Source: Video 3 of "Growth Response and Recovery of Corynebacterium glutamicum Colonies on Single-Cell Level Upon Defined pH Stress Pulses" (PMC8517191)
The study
The authors grow the bacterium Corynebacterium glutamicum (wild type, ATCC 13032) in microfluidic chambers, switch the medium to an acidic or alkaline pH for a set time, and follow colonies and single cells by live imaging.

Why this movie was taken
It is the example of a 2 h pulse of pH 10. Cells are in CGXII medium at 30 °C, first at pH 7 for 4 h, then at pH 10 for 2 h, then at pH 7 again. Single-panel phase contrast, 100x oil objective, no fluorescent marker; cells appear dark on a grey background. Chambers are 80 x 90 µm and 750 nm high, so cells are held in a single layer. Images were taken every 10 min; the printed clock (read as h:min) runs from 00:00 to 18:50. Scale bar 10 µm. The university logo at top left is an overlay.

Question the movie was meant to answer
What do individual cells do in length and division before, during and after the pH pulse, and do cells of one colony behave alike?

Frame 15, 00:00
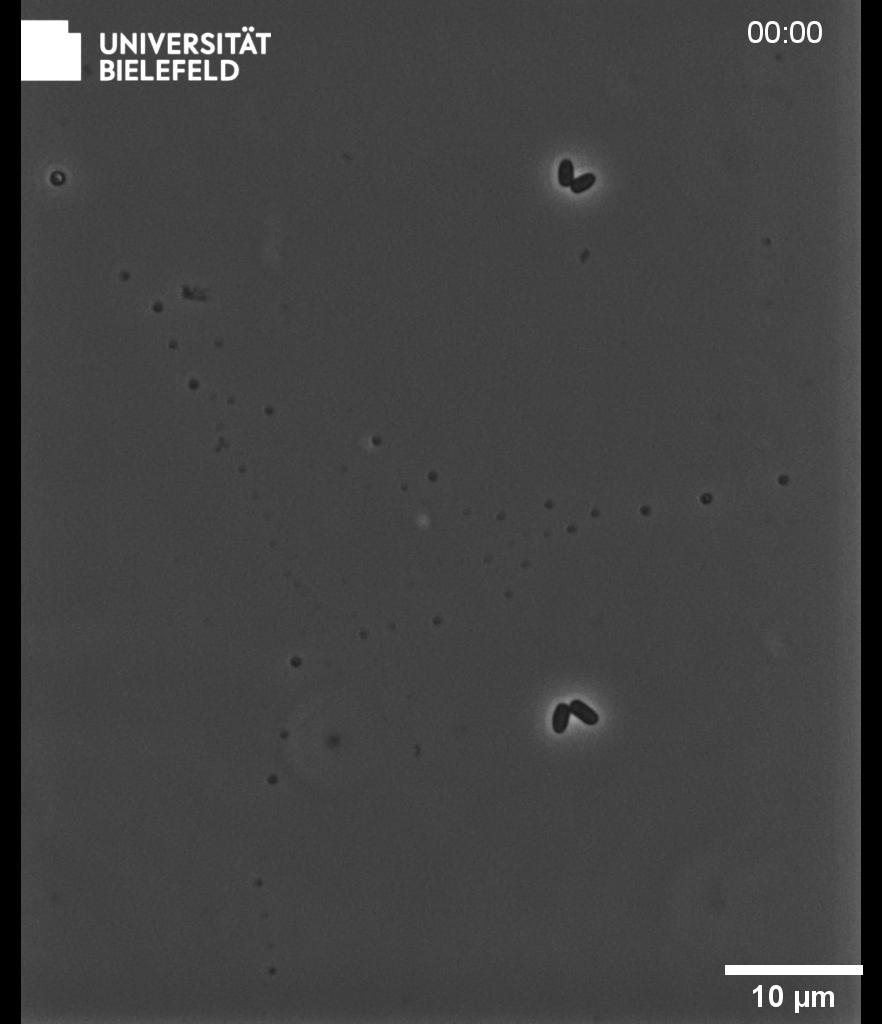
Two pairs of *Corynebacterium glutamicum* are founding separate colonies, and each pair is probably a set of sisters from a recent division. The two cells of each pair touch at one end and splay into a V. In this species that follows from division: the daughters build a septum, the outer wall layer then fractures on one side, and they snap apart within about 10 ms while still hinged (PMC4999543). All four are short, plump rods about 2 µm long, dark and smooth in outline, as expected of intact, newly divided cells.

From other work, these rods elongate by inserting new peptidoglycan, arabinogalactan and mycolic acids at their poles, organised by the scaffold protein DivIVA, and then divide near the middle. They hold the cytoplasm within about half a unit of pH 7.5 while the outside lies between pH 6 and 9; above that, internal pH climbs and growth falls steeply (PMC2807442). At pH 10 protons are scarce outside, so cells must retain or import them, probably through cation/proton antiporters. The pH gradient across the membrane reverses, but the electrical potential rises and largely preserves the total proton motive force (PMC2807442).

The clock starts in the pH 7 phase, so this is the unstressed baseline. The pulse will test whether elongation and division stop together, and whether related cells stop and recover alike. One frame cannot show growth; with two unconnected founding pairs, lineages can later be compared under the same medium.

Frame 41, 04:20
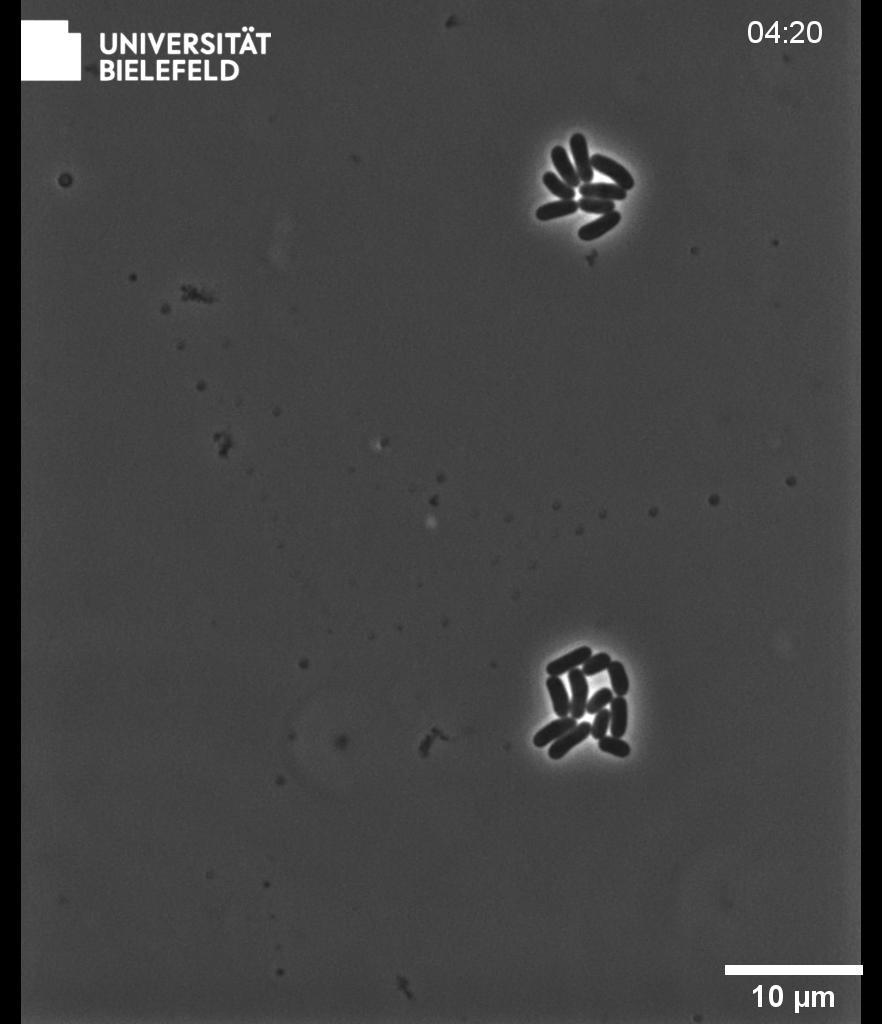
Both colonies went through about two rounds of growth and division in the pH 7 phase, with generations of roughly 70 to 100 minutes, and have now just stopped growing. The founding cells first lengthened without dividing. The lower pair became four cells by 01:30 and the upper pair by 01:50, and the colonies now hold 11 and 8. Each pair divided within ten minutes of each other, which fits sisters sharing a birth time, while the two families were already out of step. Synchrony then loosens: the lower colony reaches seven, then eight, then 11 cells, with newborns near 2 µm beside rods of about 3.3 µm. Small differences in birth size and growth rate probably accumulate. Snapping after division repeatedly re-angles daughters, leaving gaps inside the clusters.

By the schedule, pH 10 began about 20 minutes ago. Two of the lower colony's last three divisions had happened by 04:00 and the third by 04:10, so that one was probably completed as the medium changed. Between 04:10 and 04:20 neither colony gained measurable cell area, so the block set in within about ten minutes. All cells remain dark and intact, and the pulse has caught them at different cell-cycle stages.

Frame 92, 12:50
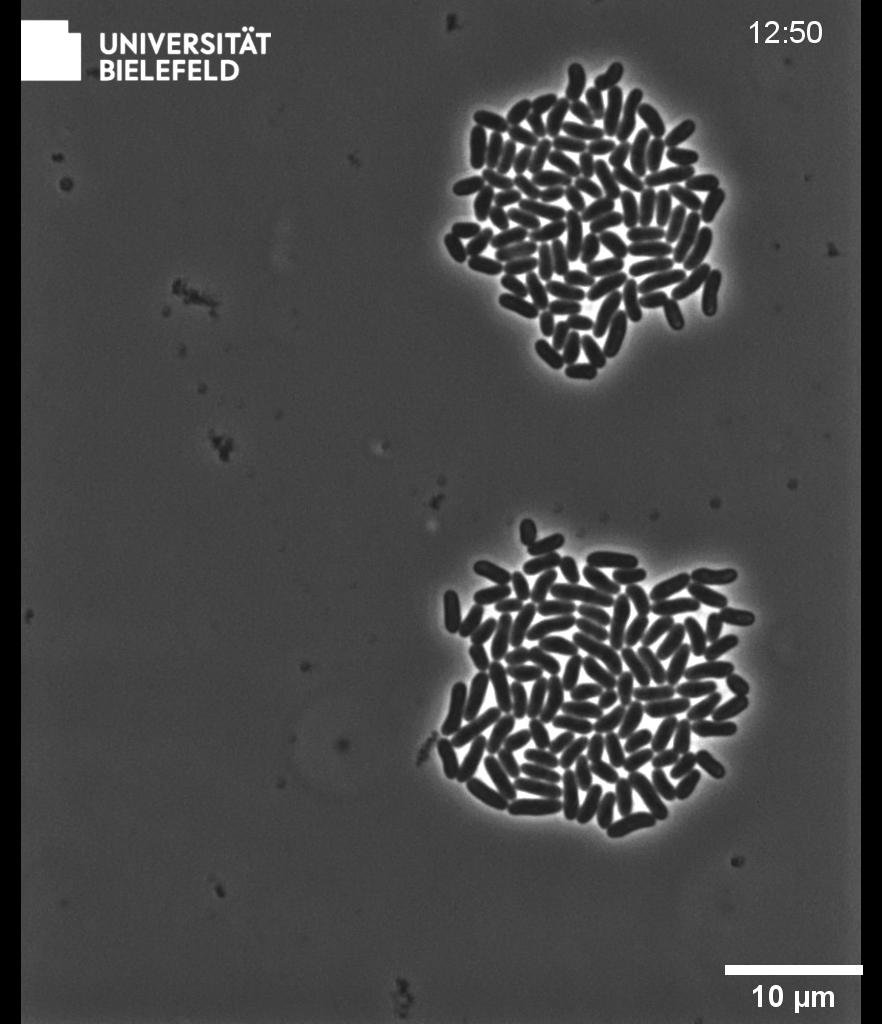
All 19 arrested cells survived the pH 10 pulse and divided again, but only after a delay, and not together. During the pulse newborns and long rods alike kept their lengths to within about 1%, so the block does not depend on cell-cycle stage. An alkaline cytoplasm probably stalled polar wall synthesis, though nothing here reports internal pH. By 06:10, just after the scheduled return to pH 7, every rod looked 3 to 4% shorter at once and regained that by about 07:10; a small volume loss or an optical effect of the medium change could explain it.

Net elongation resumed only around 07:10 to 07:30, and the first rod snapped at 07:30, an hour and a half after pH 7 returned. It had barely lengthened beforehand, so it was probably finishing a division begun before the pulse. Longer rods generally divided first and newborns last: all eight upper cells had split by 09:00, and ten of the eleven lower cells by 09:40. The exception, a rod born just before the arrest, grew slowly and split only by 12:10. Cells therefore largely resumed from the stage where they were held, with one marked straggler.

Both families reached full growth rate by about 10:00, held about 40 and 47 cells at 11:20 and a little over twice that by 12:50. Most rods are normal in length, without lasting filamentation.

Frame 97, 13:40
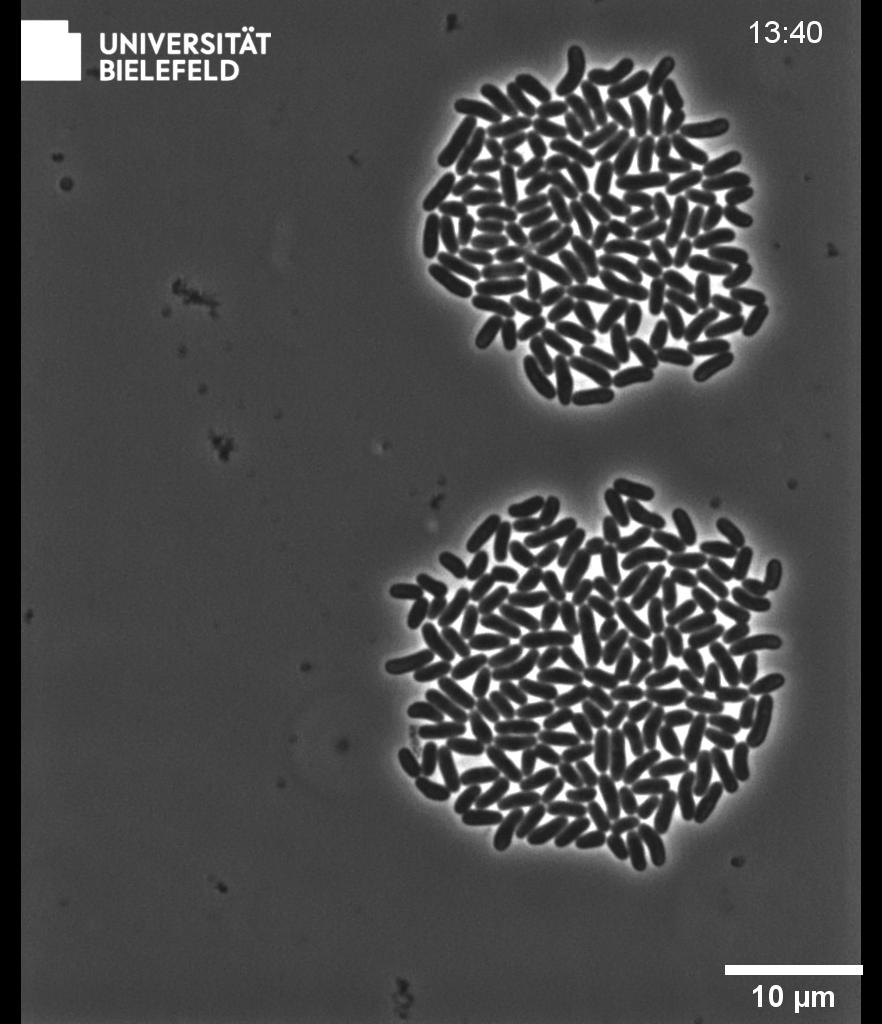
Both colonies are in steady exponential growth, and the arrest at pH 10 has left no visible brake on them. In 50 minutes each colony's footprint grew by nearly 1.6-fold while its rods kept their usual lengths. That implies doubling in about 75 to 80 minutes, within the range of generations seen at pH 7 before the pulse.

Division is spread across the interval. A rod nearly 4 µm long on the lower colony's outer edge had snapped into a V by 13:00, while another, on the side facing the upper colony, kept lengthening until 13:10 and split by 13:20. No synchrony is evident now. That fits the recovery, in which cells held at different stages made their first divisions over more than two hours, so the restart did not align their cycles.

Interior cells also seem to be growing, since the whole packing spreads outward, so nutrients probably still reach the centre. No lysed cells are evident.

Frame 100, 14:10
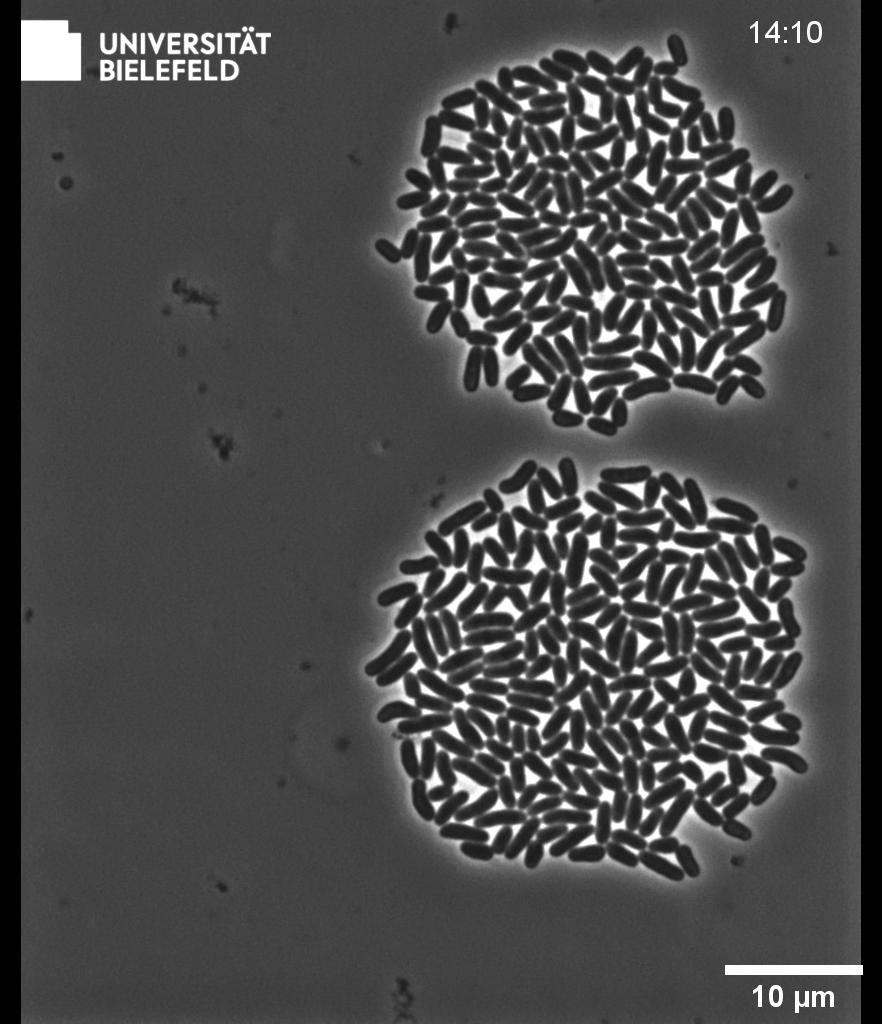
Both colonies keep growing at a steady rate, with division staggered colony-wide but locally clustered. Their footprints each expand about 1.3-fold in 30 minutes, a doubling in about 80 minutes that matches the previous interval.

On the upper colony's edge facing its neighbour, two nearby rods had each snapped into a V by 13:50; the rod between them followed by 14:00, as did another further along. Such near-synchrony suggests a shared birth time: daughters stay close after snapping, so neighbours are probably relatives, though their lineage is not traced here. Directly opposite, a lower-colony rod lengthened from about 3.1 to 3.7 µm without splitting. My earlier "no synchrony" therefore holds between lineages, but not within small groups.

Growth has narrowed the space between the families to about 2 µm, so they should soon meet and push against each other. All cells still look dark and intact.

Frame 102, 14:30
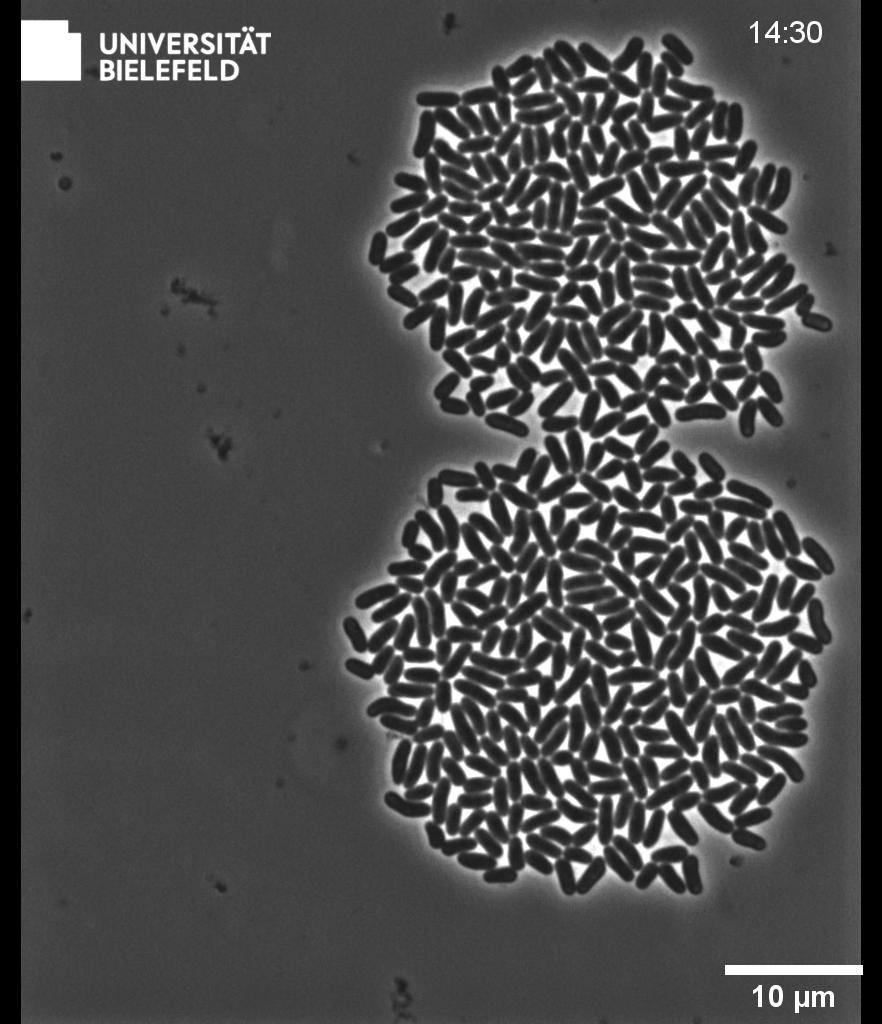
The two families have grown into each other, joining colonies that had been physically separate since the start. They were almost touching at 14:20, and ten minutes later a neck of rods about 9 µm wide connected them. Ordinary expansion is enough to explain this: a colony about 15 µm in radius, doubling in about 80 minutes, pushes its edge out by roughly 0.6 µm in ten minutes, so two facing edges close 2 µm in 15 to 20.

Division at the facing edges probably helped. The lower-colony rod that had reached 3.7 µm seems to have split by 14:20, and snapping swings daughters into open space. An upper-colony rod near the neck grew from about 3.1 to 3.7 µm without visibly splitting, so the staggering persists.

Contact has not visibly halted growth, since the far edges still advance. Gaps around the neck suggest that pressure is still low. Without a marker, the boundary between the families will become hard to trace.

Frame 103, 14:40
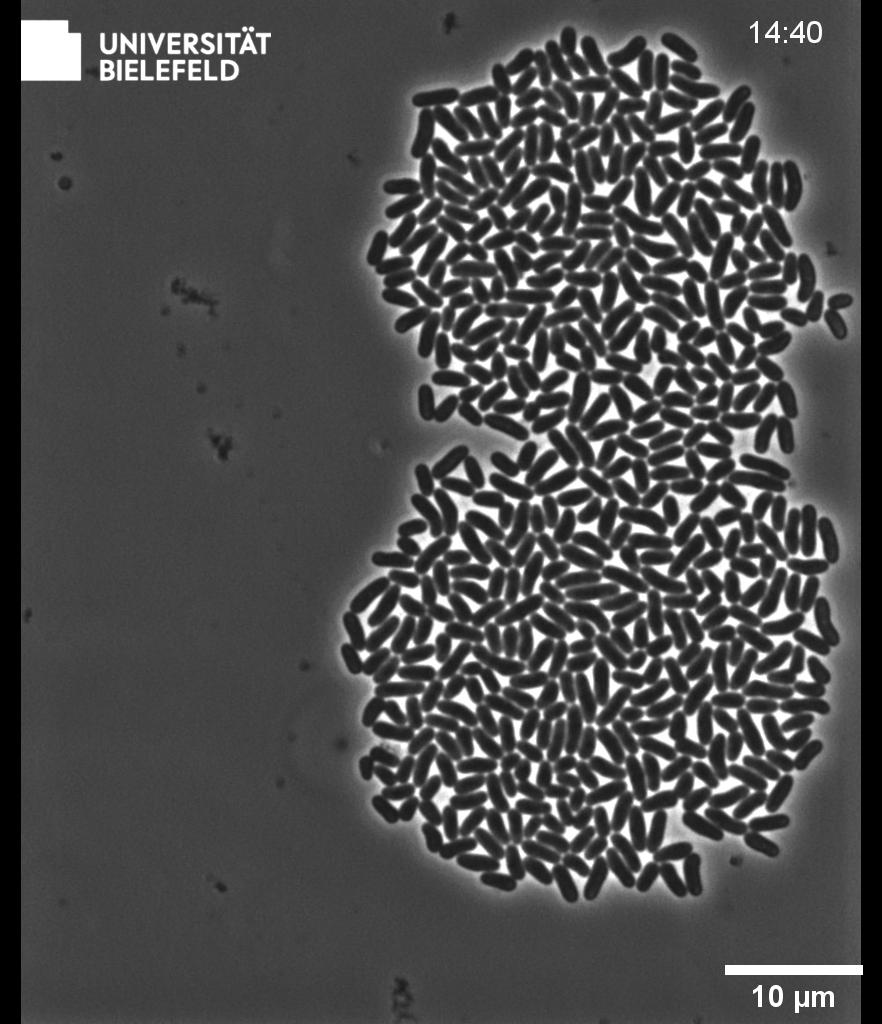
The merged families are turning into one mass, and growth in the contact zone is being relieved sideways into free space. The bridge widened from about 9 to 15 µm, almost entirely on the side nearer the outlying cells. There, a V-shaped sister pair and two long parallel rods opposite it, apparently the same cells in both frames, closed from roughly 3.5 µm to within 1 µm. Across the bridge, the rod lining the other notch hardly moved.

Even expansion predicted only about 1 µm of closure, so my earlier estimate misses these local rearrangements. Probably new length and snapping divisions push neighbours collectively toward the least resistance.

The 3.7 µm upper-colony rod has probably split, since shorter rods now lie beside the sister pair, though crowding blurs its identity. The two parallel rods, about 3.5 µm each, remain undivided. Division is thus still staggered, and contact has not visibly stopped growth or damaged cells.

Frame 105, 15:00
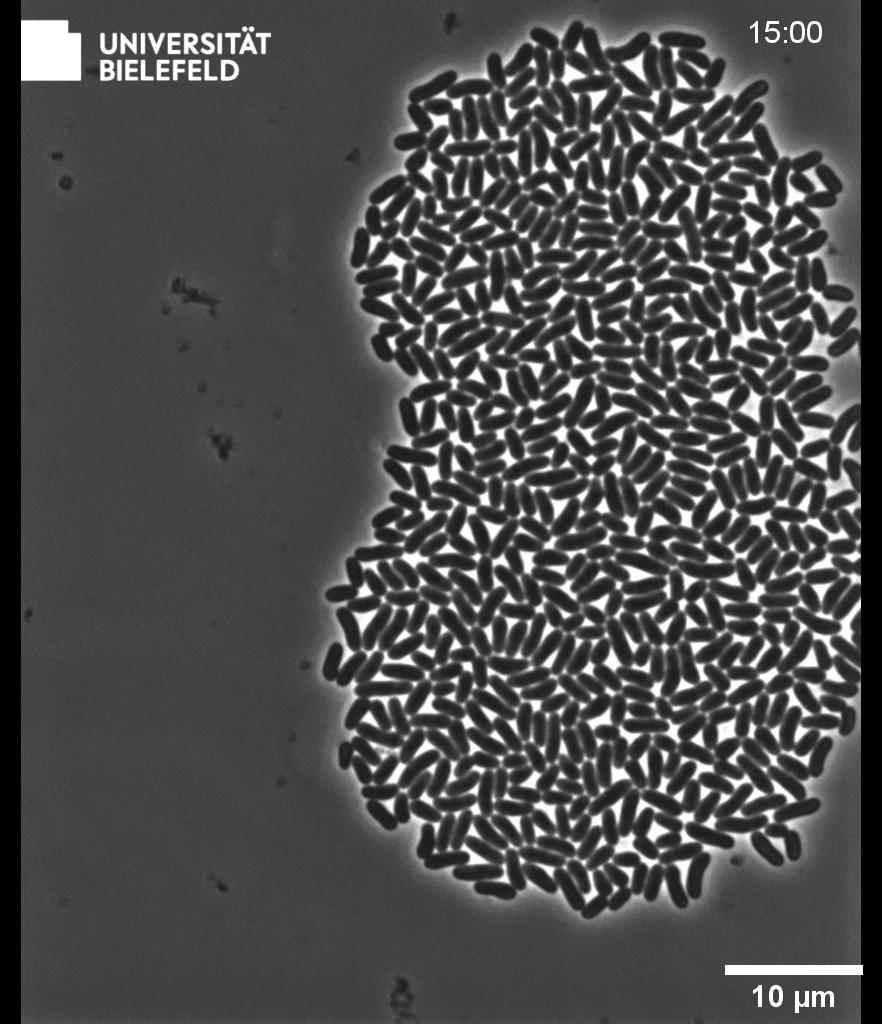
The two families now form one continuous monolayer, and growth is filling the junction from both flanks. The neck widened from about 16 µm to more than 30 µm. On the flank I described as barely moving, rods at the notch's mouth met by 14:50 and sealed off a small pocket, which was filled by 15:00. Local crowding relief is therefore not confined to the side with the outlying cells, which the main mass has now reached.

This probably reflects many cells lengthening and snapping at once, with neighbours pushed and rotated into free space; small side-by-side stacks in the former contact zone suggest crowding is aligning them locally. Contact has not halted division. The two long parallel rods at the junction seem to have split by 14:50, and a rod on the lower family's far edge snapped into a V by 15:00. All cells look intact.

Cells now cross the edge of view, so complete counts are no longer possible.

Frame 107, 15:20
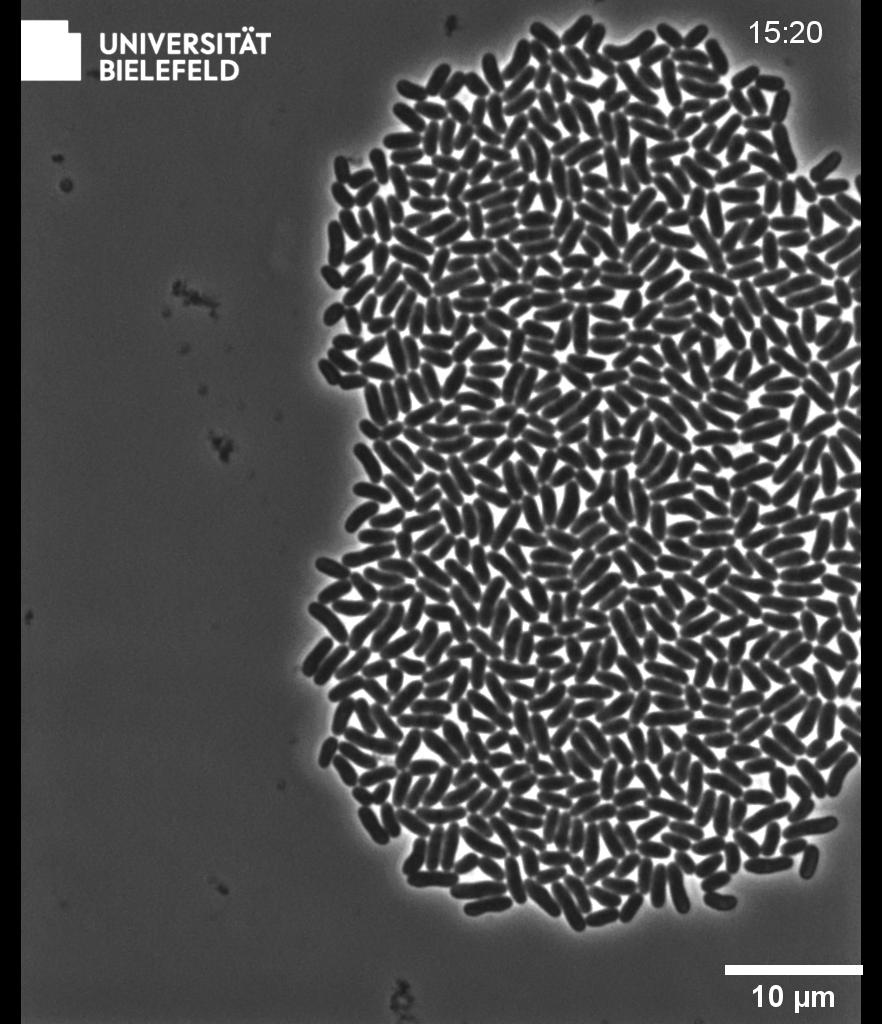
The merged population is still growing, and more of the new volume is pushed sideways than out through the two visible ends. Over 20 minutes the upper family's side margin and the waist facing the open chamber moved out about 2 to 2.5 µm and the lower family's side about 1.3 µm, whereas the ends advanced by about 1 µm or less. The last gaps toward the outlying cells also filled, as far as the view shows. Probably each family now resists the other's spread along the line joining them, so lengthening rods relieve pressure across the shorter axis.

Division remains staggered. On the upper family's far rim, a rod of about 3.4 µm was intact at 15:10 and had snapped into a V by 15:20; a bent rod at the lower end probably split as well. Two parallel rods on the lower family's side margin stayed undivided while being carried outward. Interior cells remain dark, with small gaps between them and lengths only about 5% below those near the rim, so any limit from crowding is slight and no delayed damage from pH 10 is visible.

